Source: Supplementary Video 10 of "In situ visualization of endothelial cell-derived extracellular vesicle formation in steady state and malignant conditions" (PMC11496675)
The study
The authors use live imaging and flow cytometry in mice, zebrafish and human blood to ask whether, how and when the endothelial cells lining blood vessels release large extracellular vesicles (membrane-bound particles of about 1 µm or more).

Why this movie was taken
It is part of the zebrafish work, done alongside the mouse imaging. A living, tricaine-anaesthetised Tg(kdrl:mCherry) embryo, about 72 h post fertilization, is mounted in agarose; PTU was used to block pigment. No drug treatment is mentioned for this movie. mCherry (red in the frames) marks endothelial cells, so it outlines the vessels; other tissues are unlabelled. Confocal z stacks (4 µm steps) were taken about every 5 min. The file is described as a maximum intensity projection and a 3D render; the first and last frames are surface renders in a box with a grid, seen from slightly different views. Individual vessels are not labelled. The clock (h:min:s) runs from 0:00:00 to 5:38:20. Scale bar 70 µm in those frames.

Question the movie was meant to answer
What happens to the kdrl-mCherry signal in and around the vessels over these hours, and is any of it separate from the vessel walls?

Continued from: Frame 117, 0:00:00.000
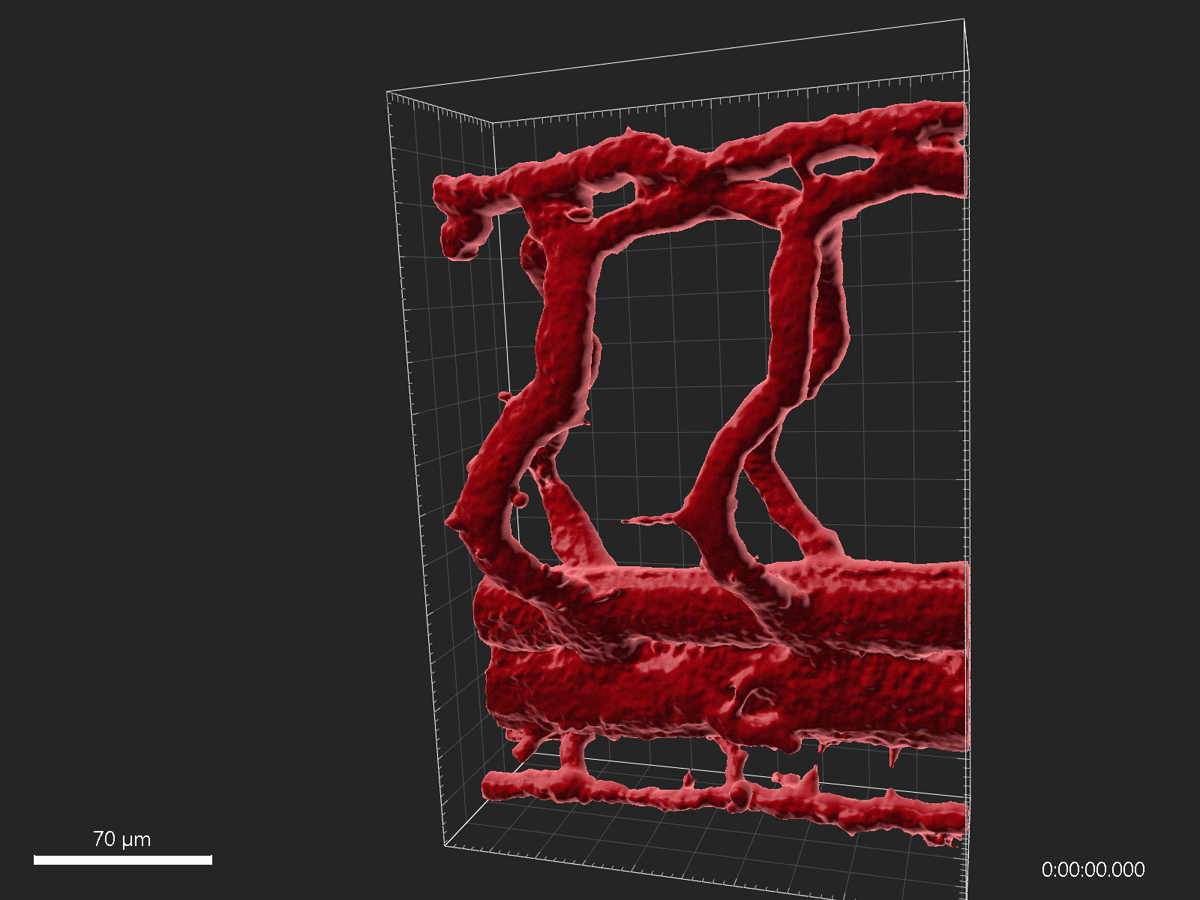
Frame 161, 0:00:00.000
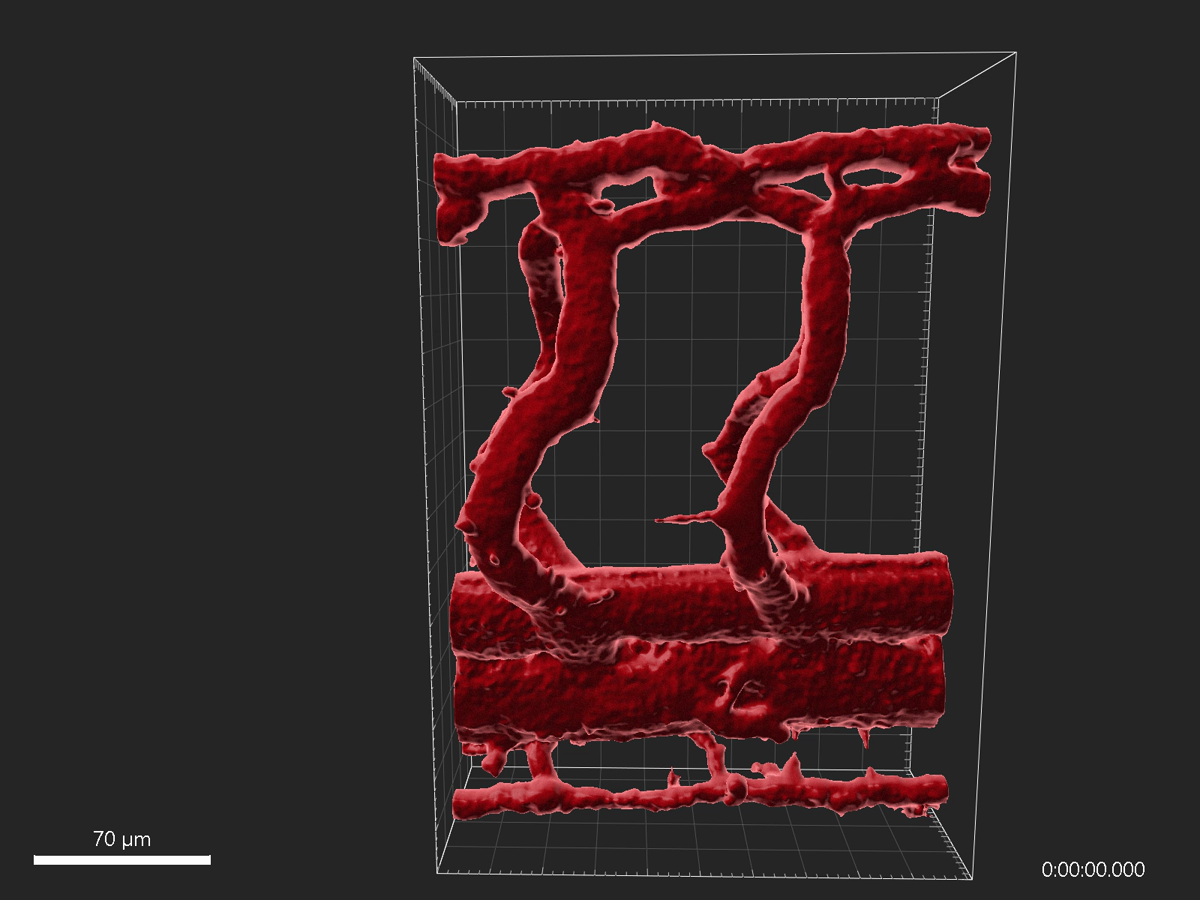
The embryo is still at time zero and the view has only turned to near side-on, so the endothelium has neither grown nor released anything.

This angle further separates the two protrusions. The beaded process keeps its full length, about 25 to 30 µm, so it lies along the trunk, as a sprout following the horizontal myoseptum might. The neighbour's spike foreshortens to a knob, as expected if it points mainly outward toward the flank.

During the turn, the small rounded body beside that neighbour stands almost clear of the wall, then overlaps it again. Its contact must be narrow, so a thinly necked bleb and a free vesicle resting nearby are both still possible. Tiny rounded bumps also dot that vessel's lower wall, probably short protrusions seen tip-on.

The neighbour's base spreads onto the vein, while the other near vessel's base fades near the aorta–vein cleft, so its venous link is less certain.

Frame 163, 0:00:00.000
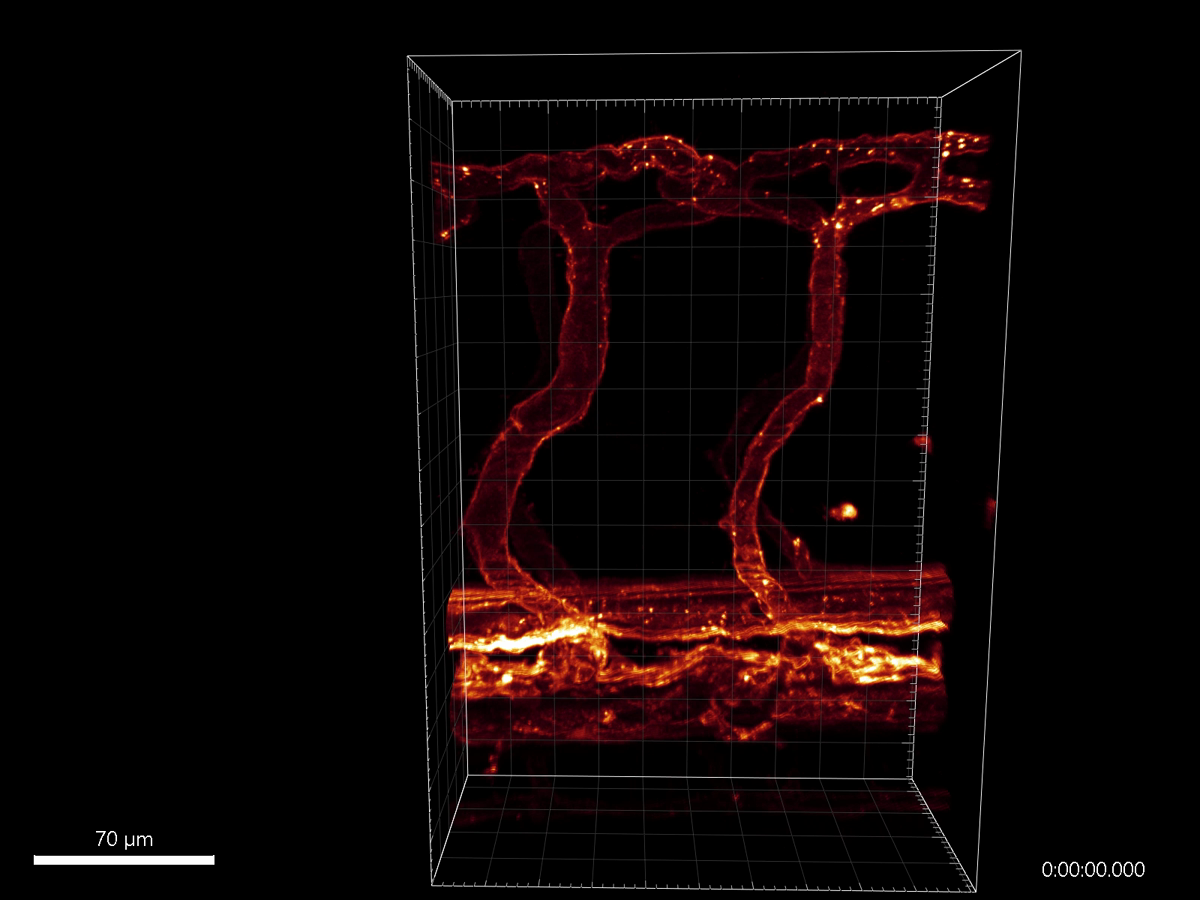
The endothelium is still at time zero, but the display now shows mCherry intensity instead of a surface, revealing a body that looks separate from the vessels. It is roughly 6 to 10 µm across, in the intersegmental space beside the thinner near vessel, with no visible link to any wall. It outshines most of the endothelium, so the surface model must have left it out, and my statement that nothing was clearly detached held only for that model. The body could be a large endothelial vesicle or fragment, but also a cell that engulfed mCherry, or an autofluorescent pigment cell.

The intersegmental walls are thin lines around open lumens, confirming that the surface exaggerated wall thickness. Bright puncta of about 1 to 2 µm stud the endothelium, especially dorsally; they may be mCherry held in lysosomes, or material at the membrane. The beaded process and knobs are barely visible, so they contain little mCherry. Bright, tangled strands lie along the aorta–vein cleft, probably overlapping endothelial layers.

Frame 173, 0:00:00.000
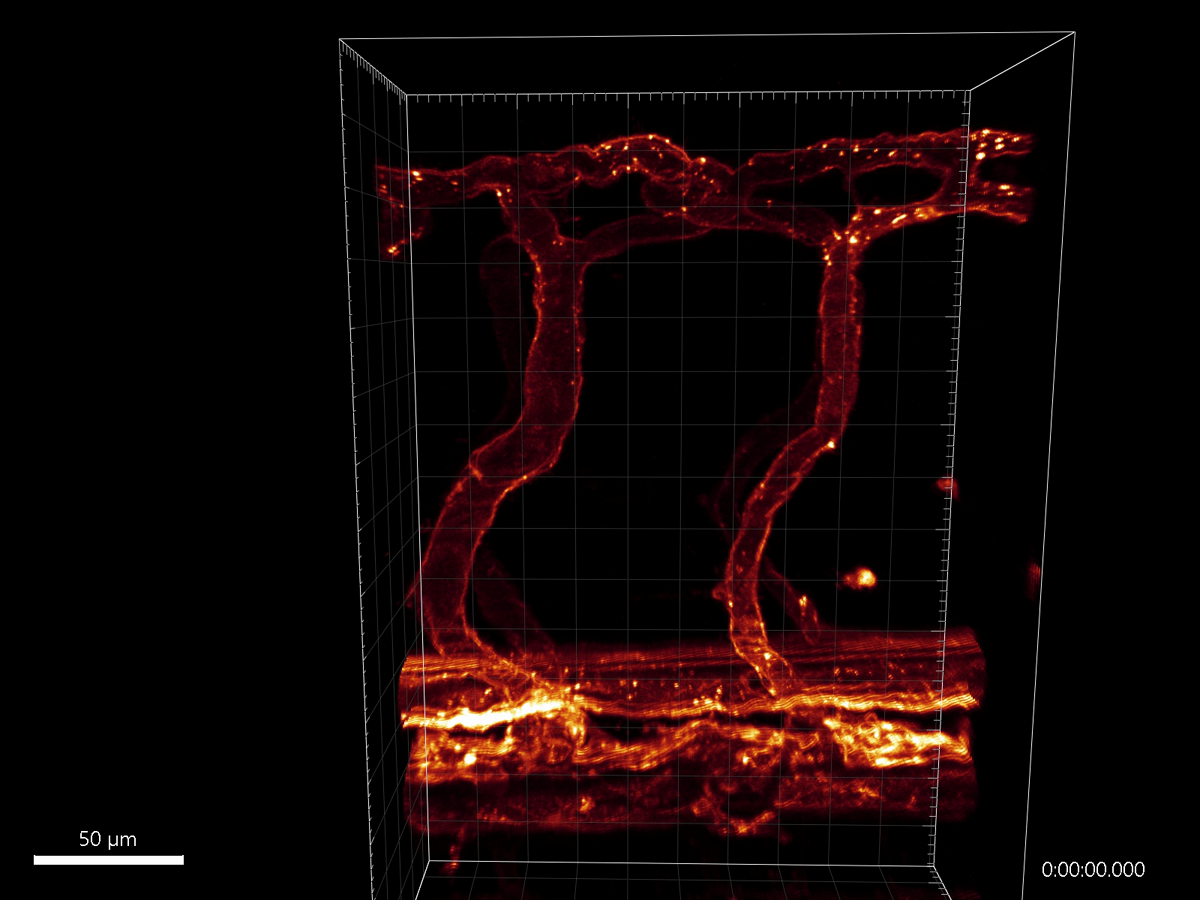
The clock still reads zero and the view has only moved closer, so the endothelium has neither changed nor released anything. The separate body now looks uneven, with a bright core about 5 µm across and a dimmer lobe on one side, roughly 7 to 11 µm overall. That suggests a fragment with packed mCherry, or a small cell holding engulfed endothelial material, more than a simple, evenly filled vesicle, though blur and saturation could hide a finer structure. It still shows no link to a wall, but this angle barely tests its depth.

Two dimmer bodies, not noted before, lie near the end of the imaged volume. They could be cut-off parts of the neighbouring segment's vessel or sprout, so they cannot be counted as released.

A bright line crosses the wider near vessel at its bend, possibly an overlap between endothelial cells or a wall fold. That vessel's base merges with the bright strands at the aorta–vein cleft, consistent with a venous link.

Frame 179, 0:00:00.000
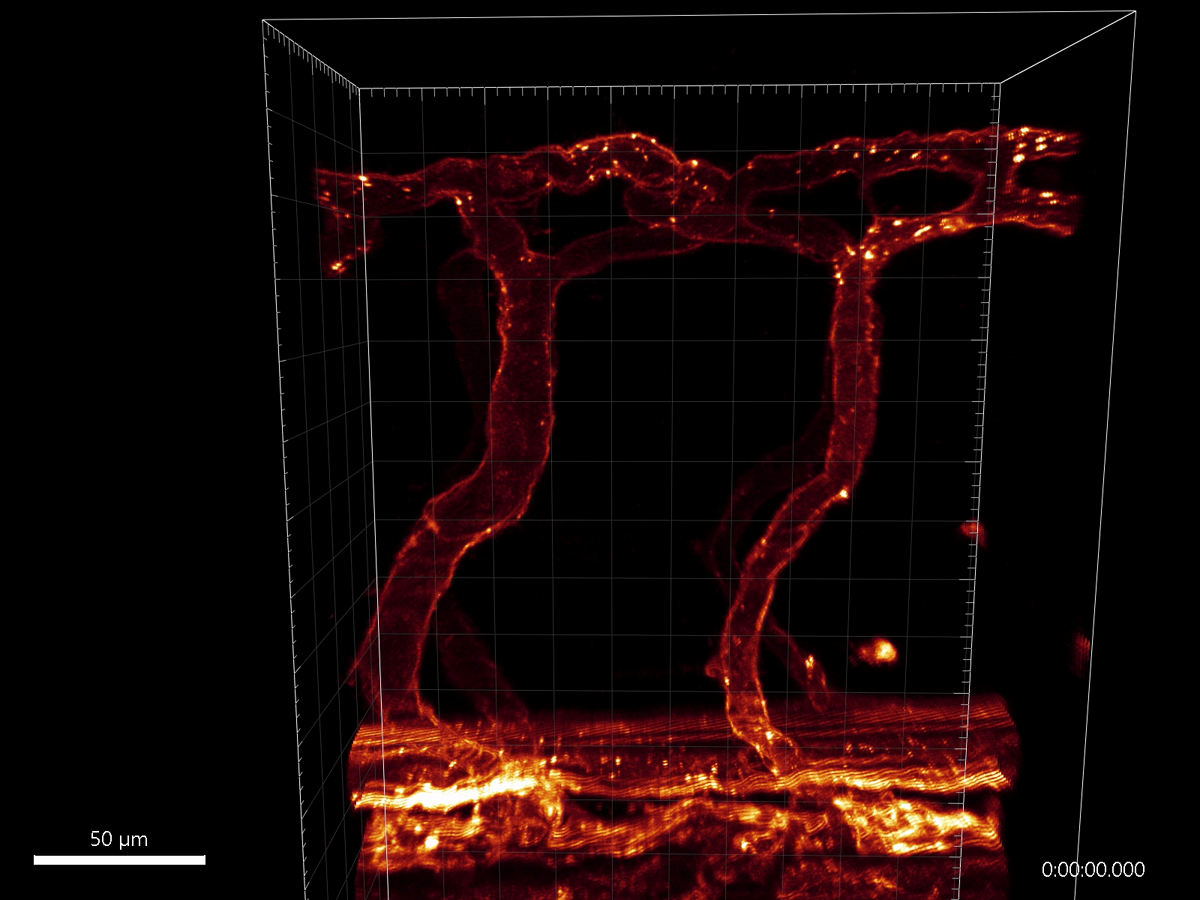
The embryo is still at time zero and the view only moves closer, so the endothelium has neither changed nor released anything. The thinner near vessel carries an outward bulge of about 4 µm near its base, probably the rounded knob followed earlier. Its dim interior and thin rim appear to merge with the vessel wall, which favours an attached bleb or short protrusion over a free vesicle.

The separate body, by contrast, still shows no bridge to any wall. Its core is far brighter than that bulge, so it holds more concentrated mCherry or is partly autofluorescent; a simple pinched-off bleb of this kind would probably be dimmer. The closest far-side vessel has a pair of bright puncta near its base, but they lie on or within that vessel and do not link it to the body.

The evenly spaced lines along the aorta probably come from the coarse z steps, so I should not have read all the strands there as overlapping endothelial layers.

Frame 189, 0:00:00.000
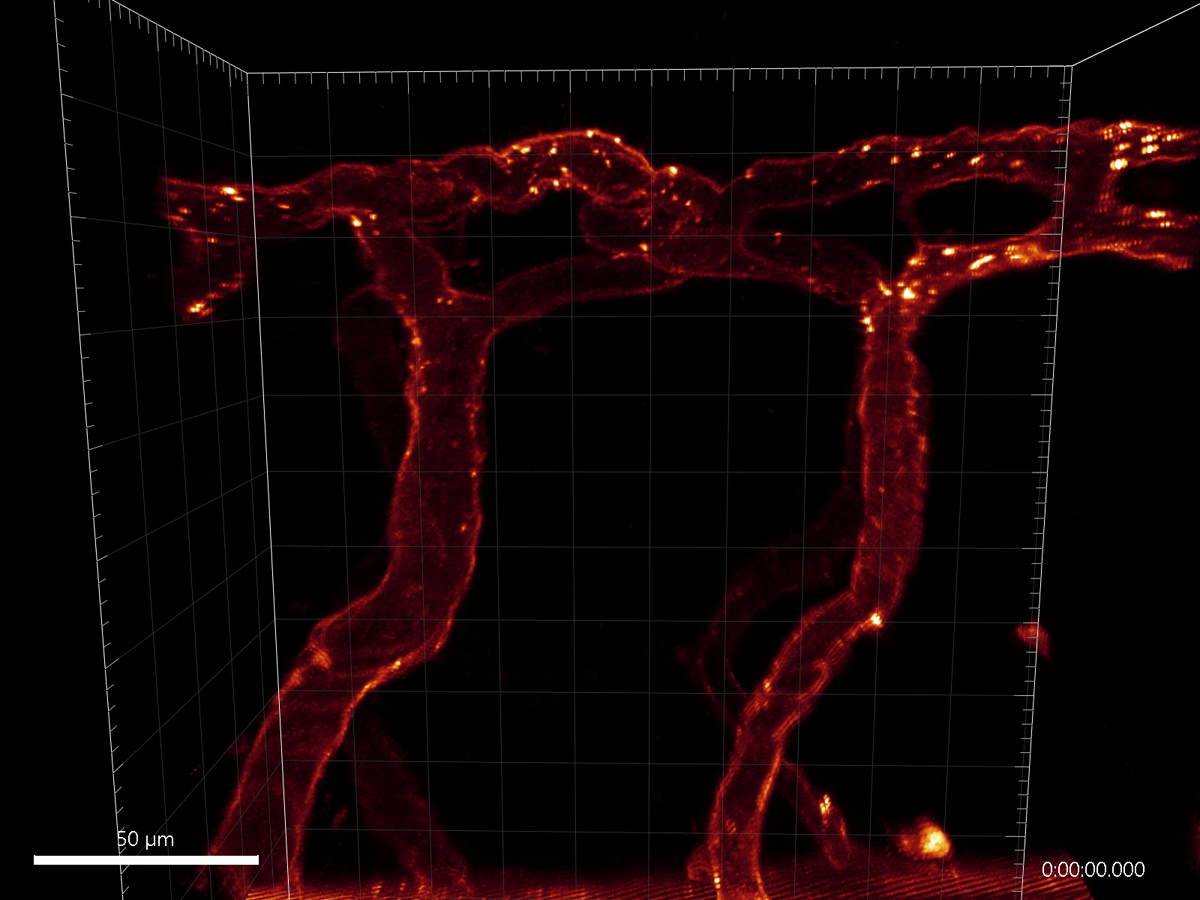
The clock still reads zero and the view only moves closer, so the endothelium has neither changed nor released anything. The dorsal anastomosis now shows that its bright puncta, mostly 1 to 2 µm, lie along or within the vessel walls, with none clearly outside. They are denser there than along most of the intersegmental walls, perhaps because these endothelial cells hold more mCherry in lysosomes or are still remodelling their junctions.

The thinner near vessel has a brighter spot, about 3 µm across, on the outer side of its bend. It may be a thickened cell edge or the root of a protrusion. The nested lines inside that bend could be overlapping cell borders, but z-step contours could produce them too.

The paired puncta on the far-side vessel now look like a stack of short stripes, so they may be one object sampled in successive z planes. The separate body still shows no bridge to a wall.

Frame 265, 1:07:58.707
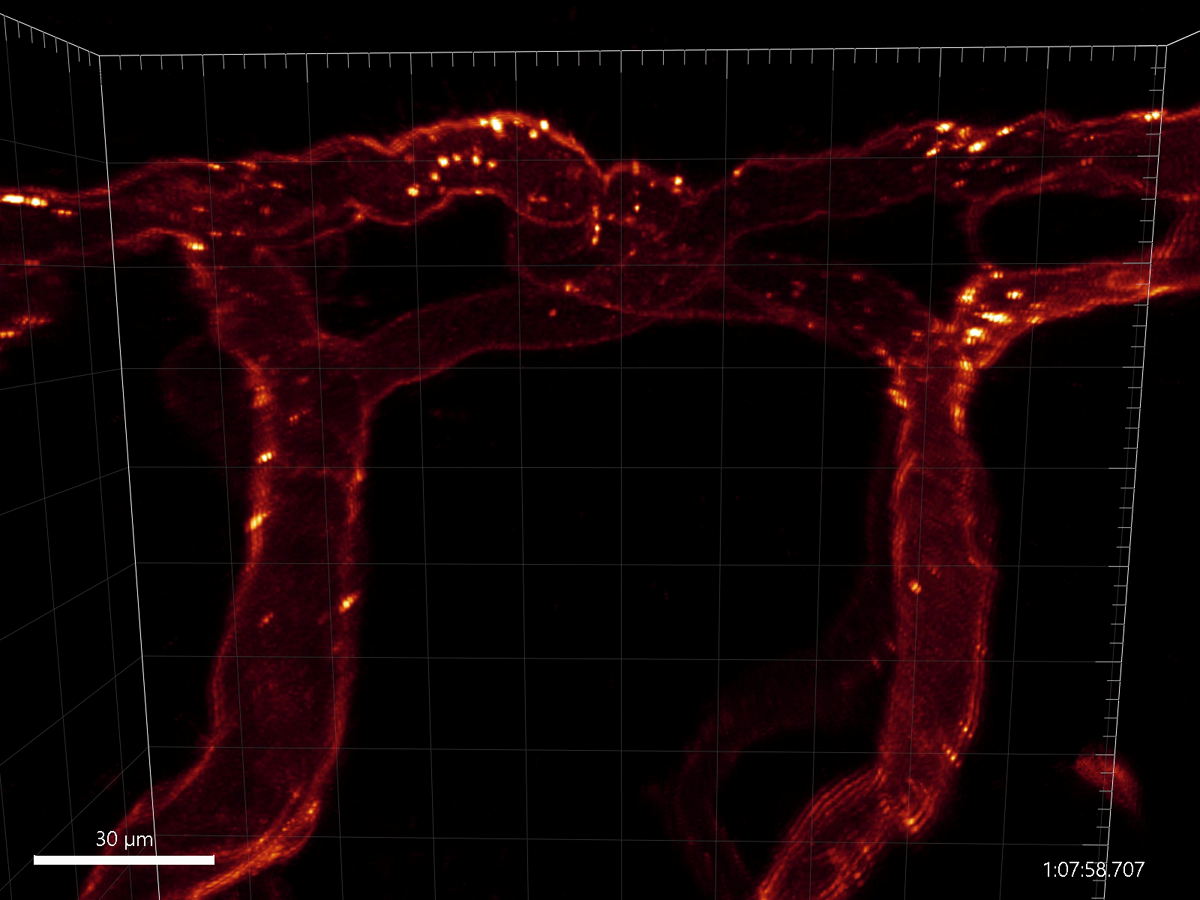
Over the first 68 minutes the endothelium keeps its branching pattern while the mCherry puncta in its walls keep rearranging. They stay concentrated in the dorsal anastomosis and its junction with the thinner near vessel, but their number, spacing and brightness change from one time point to the next; a large bright patch forms at that junction and then resolves into smaller spots. This suggests endosomes or lysosomes moving and clustering inside endothelial cells, though the roughly 5-minute interval is too long to track individual puncta. None clearly leaves a wall, and no free body appears in the part of the intersegmental space in view.

The bright spot at the thinner vessel's bend shifts and gives way to smaller spots, so my reading of a fixed cell edge or protrusion root is less likely. That vessel's straight upper tube stays about 14 to 16 µm across, much as at time zero, so it has not clearly dilated.

The dim body near the volume's end stays put. The brighter separate body is out of view, so its fate is unknown.

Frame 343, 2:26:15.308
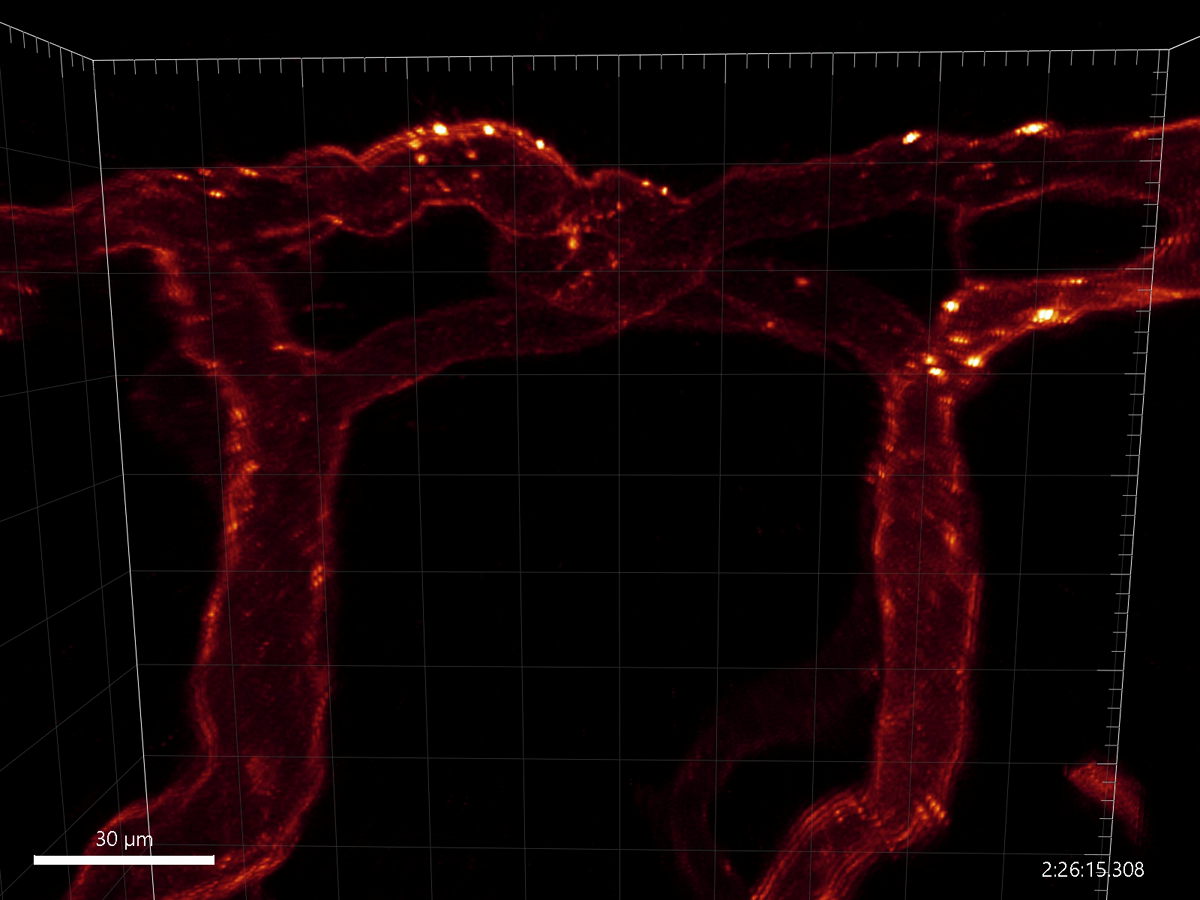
The endothelium keeps its vessels connected while continuing to shuffle mCherry-rich puncta within the walls, and nothing visibly leaves them. Along the dorsal arch of the anastomosis, bright puncta persist near the outer wall throughout, whereas a group toward the inner wall bunches, then thins to a few dim spots. A bright spot on the wider intersegmental vessel vanishes within about 13 minutes. Endosomes or lysosomes moving, fusing or leaving the sampled z planes would explain this; loss into the lumen is possible but unseen.

Both intersegmental vessels appear more sharply bent at the same level, probably because surrounding muscle or the whole trunk shifted. The thinner vessel remains roughly 16 µm wide, so its calibre is steady. Dorsally, the vessel wall bordering one gap in the network changes from rounded to straighter, suggesting modest remodelling.

The dim body at the volume's edge stays in place, more like cut-off vessel than a roaming phagocyte.

